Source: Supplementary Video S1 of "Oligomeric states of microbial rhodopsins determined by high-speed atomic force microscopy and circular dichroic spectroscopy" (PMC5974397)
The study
The authors use high-speed atomic force microscopy (HS-AFM) to image purified microbial rhodopsins, light-absorbing membrane proteins, in small flat lipid membranes on treated mica in buffer at room temperature, to see how the molecules are assembled.

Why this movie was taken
HS-AFM had earlier shown light-induced shape changes in bacteriorhodopsin, so the same test was made on KR2, a light-driven sodium pump from Krokinobacter eikastus, expressed in E. coli. The protein is KR2 278 (His-tag removed) with the N112A mutation, which slows the photocycle (M-intermediate decay 1200 ms) and pumps protons, not sodium. A 532 nm green laser is switched on periodically. Single panel after a title card; no fluorescent label. Colour is surface height, presumably brighter for higher. The printed clock runs from 0 to 201.5 s. The legend gives 2 frames per second, the title card 0.5 frame/s (x20 playback); the clock's half-second value fits 0.5 s per frame. Scale bar length and the membrane side shown are not stated.

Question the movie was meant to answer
Does the surface shape of KR2 molecules differ between dark and green-light periods, and if so, how?

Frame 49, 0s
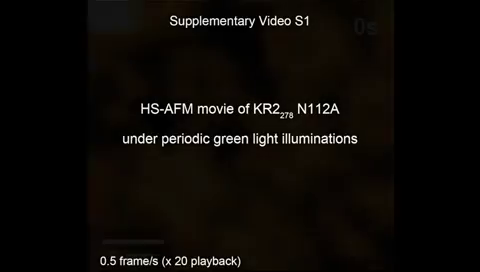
The system is KR2, a seven-helix membrane protein that holds a retinal chromophore in its core, bound to a lysine through a Schiff base. In other work KR2 assembles into pentamers, with the protomers packed side by side around a central axis. Light absorbed by retinal isomerizes it from all-trans to 13-cis, the Schiff base gives up its proton to form the M intermediate, and the wild-type protein then carries sodium outward before resetting. N112 belongs to the NDQ motif near the Schiff base. With alanine there, this mutant pumps protons instead and its M state decays in about 1200 ms, so at 0.5 s per frame it should outlast a single scan, and green light should keep many molecules in it.

The experiment asks whether that internal change reaches the surface the tip touches. In bacteriorhodopsin, HS-AFM saw illuminated protomers shift outward on their cytoplasmic side; KR2 may move less, or move on a face not exposed here.

The molecules' state cannot yet be read: the title card covers a barely visible height map at clock 0 s, too dim to resolve protomers, oligomers or gaps between them. KR2 is presumably in its dark resting state, but this frame does not establish that.

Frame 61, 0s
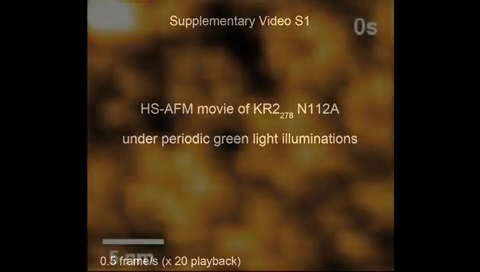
KR2 has not changed here: the clock still reads 0 s, and the brightening is the title card fading over the same height map. What becomes readable is the arrangement of the molecules. Raised protein masses sit close together, separated by lower, darker channels that are probably lipid or gaps between assemblies. The partly hidden scale label appears to read 5 nm, making the field roughly 25 nm wide, enough for only a few complete oligomers.

Several masses are about 6-8 nm across, and the one near the clock has a slightly lower centre ringed by higher protein. That fits KR2 protomers packed around a central axis, as in the pentamers known from other work, but individual protomers cannot be counted through the overlay. This map can serve as a starting reference, though nothing in it yet shows whether the molecules are dark or illuminated.

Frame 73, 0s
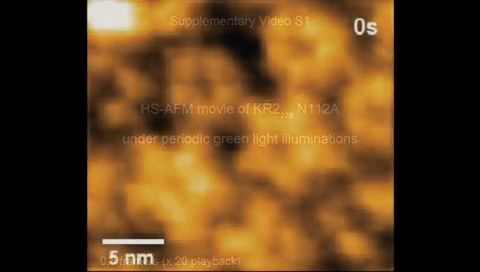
KR2 has still not changed: the clock remains at 0 s and each assembly keeps its shape and place while the title card fades, so this is the same scan and says nothing yet about light.

The scale label now clearly reads 5 nm, which confirms the roughly 25 nm field. The assembly near the clock is a ring about 6-7 nm across with a shallow central dip. The lower assembly to its left, about 7 nm wide, is split by faint grooves into lobes whose tops lie about 2 nm from the centre, so neighbours in a five-fold ring would be roughly 2.4 nm apart, a reasonable spacing for packed seven-helix protomers. These lobes are probably single KR2 molecules, though blur prevents a secure count of five.

The assemblies also differ in height before any visible response, perhaps because they sit unevenly on the mica or face opposite ways in the membrane. Any light effect must therefore be judged within the same assembly, dark against illuminated.

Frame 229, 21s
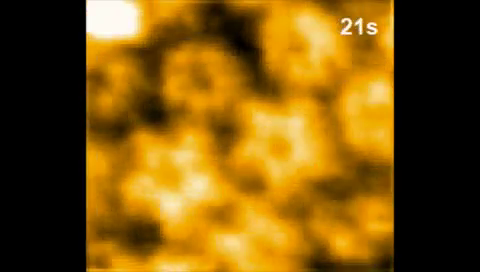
KR2 has gone through its first illuminated period, 5 to 20 s, and shows no lasting change in its visible surface. Under 15 s of green light, over twelve M lifetimes, many mutant molecules were probably held in M, though height alone cannot show that. At 21 s the light has been off for only 1 s, less than one M lifetime, so some molecules may still be in M and this is not yet a clean dark view. The pentamers stay in place and keep their outlines throughout. Individual lobes rise and dim in the dark as well as the light, and much of the higher contrast at 21 s is shared across assemblies, so neither counts as a light response.

The protomer count is now clearer: the central assembly is a five-pointed star around a dip, and its lower-left neighbour has five similar arms, supporting pentamers. Others remain rounder, lower-contoured rings, slightly narrower than the stars (about 6.4 against 7.3 nm), in both dark and light. Star and ring are therefore not light states, and are probably opposite faces of the same pentamer. Any photocycle movement must be smaller than this scan-to-scan variation, or buried.

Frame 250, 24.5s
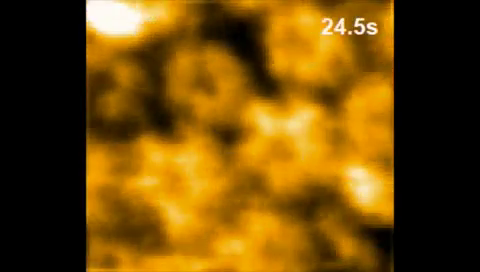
KR2 is in the dark throughout this interval, with no laser marker visible, and the pentamers hold their places. The central star keeps its dip and arms while the tallest arms change from scan to scan. At 24.5 s the two arms at one side stand out, though the star was more even at 22 s. With M decaying in about 1200 ms, most molecules should have reset by now, so this flicker probably reflects thermal motion of flexible surface loops and tip contact rather than the photocycle.

The real change is beside the lower-right pentamer: a taller mass, about 3-4 nm across, streaks into view at 21.5 s, is distinct by 22 s, and then shifts by 1-2 nm between scans, moving toward the upper neighbour by 24.5 s. It could be a loosely held KR2 molecule or fragment, or adsorbed lipid or protein pushed by the tip. Its arrival in darkness, at one site only, argues against a light-driven shape change shared by the pentamers.

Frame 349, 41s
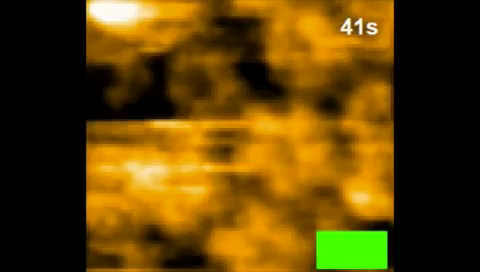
KR2 enters its second illuminated period, and its pentamers keep the same form as in the dark. The laser comes on at 35 s, so by 38.5 s the mutant has had 3.5 s of light, nearly three times its M decay time, and M should have built up if the light is strong enough. Even so, the two stars still show arms around a dip and the rings stay rounded, with the centres in place. The arms were very sharp in darkness, at 30 s, and are still readable in light, so sharpness does not simply track the photocycle. Any retinal-driven helix movement is probably too small to resolve, or on a face the tip cannot touch.

The tall mass flickers from scan to scan in darkness, standing out at 27.5 and 30 s and sinking by 31.5 s. It partly returns under light from 36 to 37 s and then sinks again, as expected of loosely held material.

At 41 s the left-hand pentamers seem to sink, but the height jumps along one scan line with streaks below, pointing to a tip or feedback disturbance rather than collapse.

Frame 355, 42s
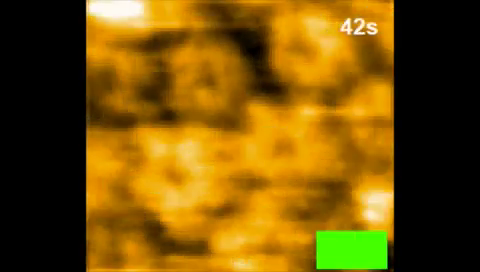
KR2 stays under green light throughout, and its left-hand pentamers are back at nearly their usual height within one scan. This supports a tip or feedback disturbance at 41 s: a collapsed pentamer would be unlikely to rebuild in 0.5 s, and a return to the dark state is not expected while the laser is on. The upper-left ring regains its rounded wall and central dip in the same place. A fainter step along a scan line remains at 42 s, so part of the height difference between this ring and the star below it is not molecular.

The lower-left star, smeared at 41 s, again shows its dip. Its tallest parts switch from the lower arms at 41.5 s to the upper pair at 42 s, under unchanged light. Such flicker also occurred in darkness, so it is probably loop motion or tip contact rather than the photocycle.

The tall mass fades at 41.5 s and returns by 42 s about 1 nm away, still behaving like loosely held material.

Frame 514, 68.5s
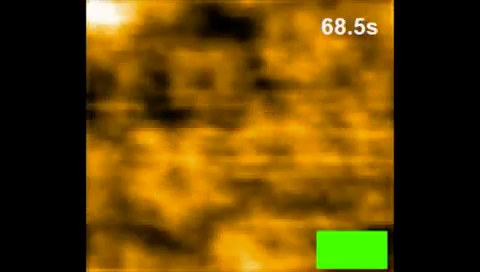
KR2 goes through a full dark period, with the laser off from 50 to 65 s, and is illuminated again by 68.5 s, yet its pentamers do not switch form. At 51 s some molecules may still be in M, but 64 s is a clean dark view, about twelve M lifetimes after switch-off, and both show arms around a dip in each star. At 55.5 s, also dark, both stars are blurred. In light at 66.5-67.5 s both stars are readable again, and at 68.5 s the lower-left star keeps its five arms while the central one is smeared by scan-line streaks. One pentamer losing detail while its neighbour does not argues against a shared photocycle movement.

The loose mass at the edge builds up under light from 43.5 s, grows to about 4 nm across and stays through nearly every dark scan. It is still fully present at 65.5 s, just after the light returns, then sinks abruptly at 66 s and is nearly gone by 68.5 s. This timing could suggest a light effect, but the mass rose and stayed under light only 20 s earlier. The other tall mass, at the upper-left corner, remains, so the loss is local: probably loose material swept off or detached.

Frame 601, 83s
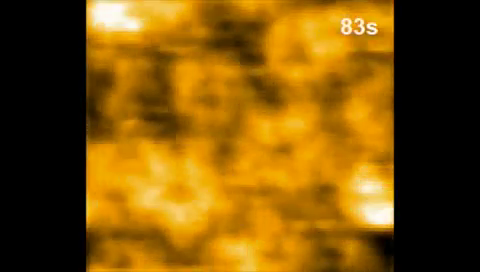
KR2 stays under green light until 80 s, and its pentamers keep the same form throughout. At 75.5 s, after 10.5 s of light or nearly nine M lifetimes, both stars show arms around a dip about as clearly as at 64 s in darkness, so light does not loosen them visibly. At 78 s the upper-left ring is still a rounded wall with a central dip. At 83 s, in darkness, the lower-left star is well defined while the central one is blurred, so detail varies by molecule and scan rather than with the laser.

The loose mass was not lost for good. Under light it appears only in single scans, full-sized at 69.5 s and smaller at 75.5 s, and is gone from 77.5 to 80 s. It returns at 81 s, one second after the light goes off, is largest at 82.5 s and is split in two at 83 s. Its absence in this light period looks suggestive, but in the previous one it built up and stayed, so the pattern does not repeat. Loose material probably leaves and re-occupies this site, or is pushed about by the tip.

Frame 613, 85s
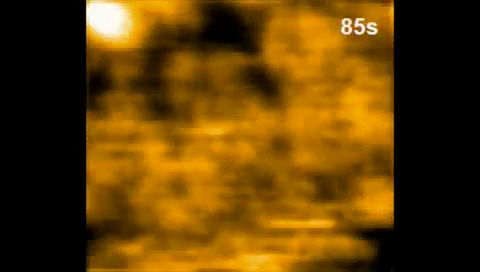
KR2 stays in darkness, with no laser marker visible, and its pentamers first become clear and then lose detail together. At 84 s, at least 3.5 s after the light went off and about three M lifetimes later, most molecules should have reset; both stars show arms around a dip, and the rounded rings near the clock and to the left of it show their central dips. One scan later nearly all are blurred. The laser cannot explain this, and five-fold assemblies are unlikely to come apart in 0.5 s: at 85 s, the dips of both stars are still faintly visible in nearly the same places.

The blurring comes with a strong streak below the pentamers at 84.5 s, and the tall mass at the lower right, compact and bright at 84 s, fades in that same scan and is low by 85 s. Possibly the tip dragged or picked up this loose material and became blunter, though a feedback disturbance would also fit. Either way, shared loss of detail is not by itself a light response.

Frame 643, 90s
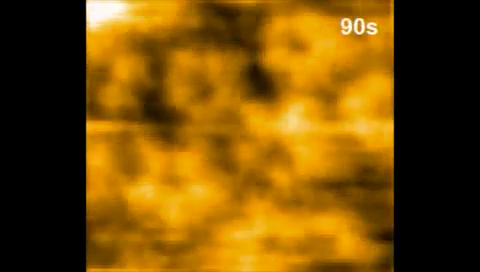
KR2 stays in the dark, with no laser marker visible, and its pentamers regain their form after the shared blurring. Detail is still poor at 86 s and worst at 86.5 s, when strong scan-line streaks cut across several assemblies. It then improves unevenly: the upper-left ring shows a wall around a central dip at 88.5 s but softens again at 89 s. At 89.5 s the ring and the lower-left star sharpen together within one scan, in nearly their old places. Such a sudden, shared return means the protomers almost certainly never separated. It favours a temporary tip problem, perhaps loose material picked up and then shed in steps between 86.5 and 89.5 s, over a lasting blunting. With the light off for many M lifetimes, the photocycle can explain neither the loss nor the recovery.

The central star is sharper by 89.5 s but still uneven at 90 s. The mass at the lower-right edge, still present as a low remnant at 87 s, is gone from 87.5 s onward; the tip probably displaced it around the streaked scan.

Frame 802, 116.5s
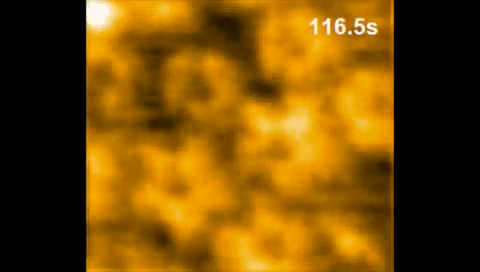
KR2 passes through another full light period, 95 to 110 s, and its pentamers keep the same overall form. The central star had already recovered its arms and dip in darkness by 93 s, before the light. It looks similar at 107.5 s, after 12.5 s of light or about ten M lifetimes, and at 116.5 s, dark for 6.5 s or about five lifetimes, with the same two upper arms tallest. With many molecules probably in M in the first view and mostly reset in the second, this is a good same-molecule comparison, and it shows no outward shift of the protomers. The upper-left ring likewise matches at 94.5 s (dark) and 107.5 s (light).

One arm of the central star, facing the gap between the upper-left ring and the lower-left star, stands lower than in the first minute. It does so in darkness before 95 s, in light and in darkness afterwards, so the photocycle does not explain it; the protomer may sit deeper or carry a folded loop.

The lower-left star's tall lower arms at 107.5 s are not a light response, since a similar pattern appears in darkness at 90 s. Detail is lost across the pentamers at 110.5-111.5 s, just after switch-off, and is back by 112 s. No such loss follows the earlier switch-offs, so a tip effect is likelier than a response to darkness. The tall mass has not returned to its old site.

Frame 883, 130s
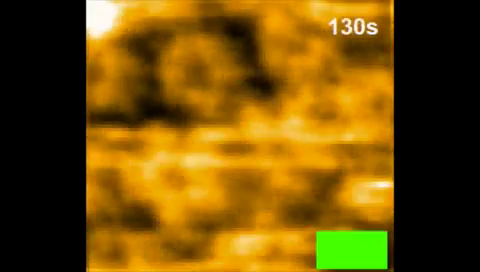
KR2 enters another green-light period at 125 s, but the main change comes earlier, in darkness. At about 120 s the central star's low arm, the one facing the gap by the ring left of the clock, sinks further, and the star's apparent centre moves about 1 nm away from that ring. The star now looks open on this side, with four strong arms. One protomer has probably tilted, sunk or lost a raised surface loop, perhaps under tip force; loss of the protomer is also possible. Part of the apparent shift may come from the lost arm itself.

The other pentamers keep their five-fold or ring form. The ring left of the clock has the same wall and dip at 121 s in darkness and at 127.5 and 130 s in light, by which time it has been lit for 5 s, about four M lifetimes. Both stars carry taller arms at 125.5-127.5 s, but the ring does not rise with them, and the central star's tall upper pair was already present in darkness at 116.5 s, so this looks like loop motion or tip contact.

Loose material is back near its old site at the right-hand edge, streaky at 121 s and distinct at 123.5 s, both dark, and it comes and goes in light. At 130 s a height step along scan lines cuts through the stars, probably a tip or feedback disturbance as at 41 s.

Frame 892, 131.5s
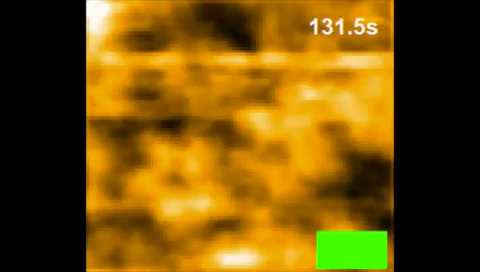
KR2 stays under green light throughout, and its pentamers lose detail together and then partly recover, with no change in illumination. By 131.5 s the mutant has been lit for at least 6 s, about five M lifetimes, so a large M population is probably being maintained, and the photocycle should not drive a shared swing within 1.5 s. The ring left of the clock and both stars are blurred at 130.5 s and still soft at 131 s. At 131.5 s the lower-left star again shows its arms around a dip in the same place, so its protomers almost certainly stayed assembled.

The loose mass at the right-hand edge is distinct at 130 s, low and streaked at 130.5 s, and replaced by a deep gap at 131.5 s. A strong streak crosses nearby at 131 s, just before the star sharpens. As around 85-88 s, the tip possibly picked up this material and shed it, though a feedback disturbance also fits. Height steps still cut through the ring at 131.5 s, so it cannot be compared with its dark form here.

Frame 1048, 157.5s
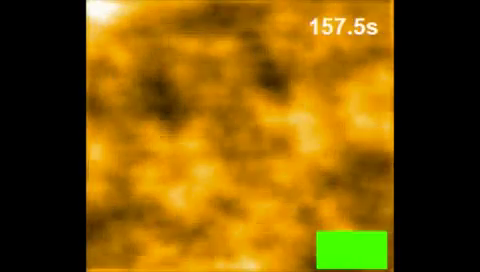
KR2 leaves the light at 140 s, passes through a dark period and is illuminated again at 155 s, and no pentamer changes form at either switch. At 136 s the mutant has had 11 s of light, about nine M lifetimes, and the ring left of the clock shows a rounded wall around a dip. It looks much the same at 144.5 and 149 s, dark for 4.5 and 9 s. This is the best light-dark comparison so far, and it shows no resolvable outward shift.

The central star does not recover its lost symmetry. Its arm facing the gap beside the ring has sunk further by 135-140 s, still in light, leaving the dip open on that side, and it stays equally low in the dark that follows. Had this been an M-state movement it should have reset within seconds of darkness, so it is probably a lasting change in one protomer or its surface loop. The lower-left star keeps all five arms; they are tall at 144.5 s but faint by 149 s, both dark, so that change is not light-driven.

Detail is only slightly softer at 153 s, still dark, but at 157.5 s, after 2.5 s of light, the ring is hard to trace. A brief tip effect could explain this, though light could add to it. An elongated mass in the lower-right corner holds its place through the dark, but the laser marker covers it in light, so its response cannot be judged.

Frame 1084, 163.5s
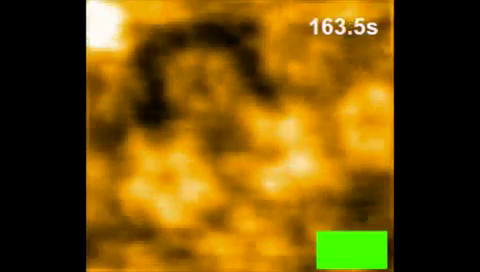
KR2 stays under green light, and its pentamers regain detail while illumination continues. The ring left of the clock, hard to trace at 157.5 s, shows a wall around a dip by 158.5 s, and again at 160.5 and 162.5 s. By 163.5 s, after 8.5 s of light (seven M lifetimes), the lower-left star has five raised lobes around its dip. M should be near a steady level by then, so the recovery argues against light as the main cause of the blur at 157.5 s and again shows no resolvable outward shift of the protomers.

The central star remains open on the side facing the gap by the ring, while its other arms still change between scans; its lower pair stands out at 163.5 s. Brief bright specks appear on the ring at 159.5 s and near the right-hand edge at 161.5 s, just before the sharp scan at 162.5 s; the tip possibly shed loose material there. Between 161.5 and 163.5 s the stars and ring shift together sideways by about 0.5 nm and begin to return, as stage or membrane drift would produce. Drift probably also brings more of the corner mass into view.

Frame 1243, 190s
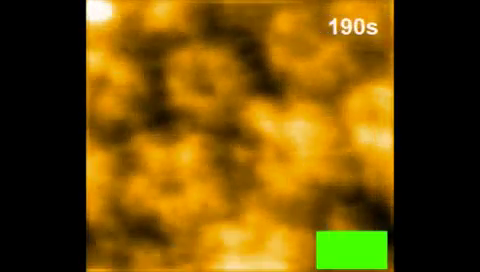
KR2 goes from light to dark at 170 s and back into light at 185 s, and its pentamers keep their form across both switches. At 181 s, dark for 11 s (about nine M lifetimes), the ring left of the clock has an even wall around its dip. It matches this at 190 s, when it has been lit for 5 s, about four M lifetimes. The view at 185.5 s looks the same but comes too soon after switch-on to test M. This is now the clearest match for the ring, and any outward protomer movement must be below its resolution.

The lower-left star is a useful control: its lobes stand tall under light at 163.5 and 168 s and lower in darkness, but they do not rise again by 190 s in light. Their height therefore does not follow the laser, and tip contact or flexible loops remain likelier causes. The central star stays open toward the gap by the ring through light, dark and light, so its low arm does not follow the laser either.

An assembly at the lower edge again forms a ring around a dip, as it has done in earlier dark and light periods, and is probably another pentamer. The channel beside it was already deepening at 168 s, before darkness, so that change is not triggered by the switch.

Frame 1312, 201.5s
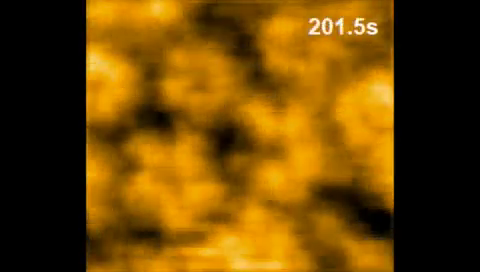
KR2 stays under green light until 200 s and is back in the dark by 201.5 s, and its pentamers do not change form with the switch. The ring left of the clock shows a wall around a dip at 192, 195.5 and 199.5 s, after up to 14.5 s of light, and a softer version at 201.5 s. With only 1.5 s of darkness, just over one M lifetime, some molecules may still be in M, so this last view is not a clean dark reference.

The central star swells at 197.5 s and is low again by 199.5 s, both lit. Its dip stays open toward the gap beside the ring at 195.5 s in light and 201.5 s in darkness, the same lasting asymmetry that built up over many light and dark periods. The lower-left star keeps its five arms.

The tall upper-left corner mass shrinks while the light is still on, to a thin remnant at 199.5 s, and is gone by 201.5 s. Its loss therefore begins before switch-off; the tip probably displaced it, or it slid out of view at the edge.

Across the movie, repeated switches produce no reproducible, resolvable surface change. A movement smaller than about 0.1 nm in the ring radius, one on the hidden face, or weak photoactivation remains possible.

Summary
KR2 is a retinal-bearing seven-helix pump whose protomers assemble around a central axis. In N112A, green light should isomerize retinal and accumulate M, which decays in about 1200 ms. The molecules form five-armed stars, about 7.3 nm across, and rounded rings, about 6.4 nm across, each with a central dip; the stars' lobes support pentamers. The light is on for 15 s in every 30 s, from 5-20 s to 185-200 s, seven periods in all. Through these, the lower-left star and the ring left of the clock keep their form, and neighbouring centres stay within about 1 nm of their starting spacing. The central star changes slowly instead: its arm facing the gap beside the ring is lower by 90-95 s, sinks further at about 120 s in darkness and again by 135-140 s in light, and stays low in light and dark, leaving the dip open on that side. Shared detail is lost and regained within seconds, in the dark at 84.5-89.5 and 110.5-111.5 s and in light at 130-131.5 s, probably because of a contaminated tip or feedback disturbance rather than disassembly. Loose material near the right-hand edge comes and goes; it fills nearly every dark scan from 50 to 65 s and is rare in the next light period, but it built up and stayed under light before that.

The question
The movie answers for the exposed surface: there is no reproducible difference in pentamer shape between dark and green light. Compared over all periods, the radius of the raised ring in the ring left of the clock and in both stars differs by 0.02 nm or less between light and dark, within the variation between periods. An artificial 5% outward shift, about 0.1 nm, added to the lit scans is clearly detected by the same comparison. Bacteriorhodopsin D96N, by contrast, shifts its cytoplasmic E-F loop outward by about 0.5 nm in HS-AFM, and its extracellular face shows no change (PMC8664958). A shift that large, shared by most protomers on the exposed faces, would have been seen here. In wild-type KR2, crystals of the later O state show helix shifts of only 0.1-0.2 nm, mainly at the extracellular ends (PMC7195465), so a small movement would not be surprising. Photoactivation is not measured, and this is one field, so too little M, a smaller movement, or one on a hidden face remains possible.

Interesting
First, stars and rings coexist and do not interconvert. They may be opposite faces of the pentamer, inserted both ways in the membrane. If so, both faces were tested here at once. Moderate confidence; label one terminus with an antibody, or image membranes of known orientation.

Second, one arm of the central star sinks for good while the same arm of the lower-left star does not. One protomer may have tilted, sunk or lost a raised loop under the tip. High confidence that it does not follow the laser, low for its cause; vary tapping force and look for the same loss in unlit membranes. The quicker flicker of lobes is less clear: in both stars the two upper arms, crossed by the same scan lines, rise and fall together, so part of it is probably tip contact or scan-line error rather than independent loops.

Third, the pentamers hold together for over 200 s and no protomer exchange is seen. Close packing or mica contact may hold them, and tight protomer interfaces may keep each pentamer together. High confidence for the stability, low for its cause; compare lower protein density, membranes suspended off the mica, and interface mutants.

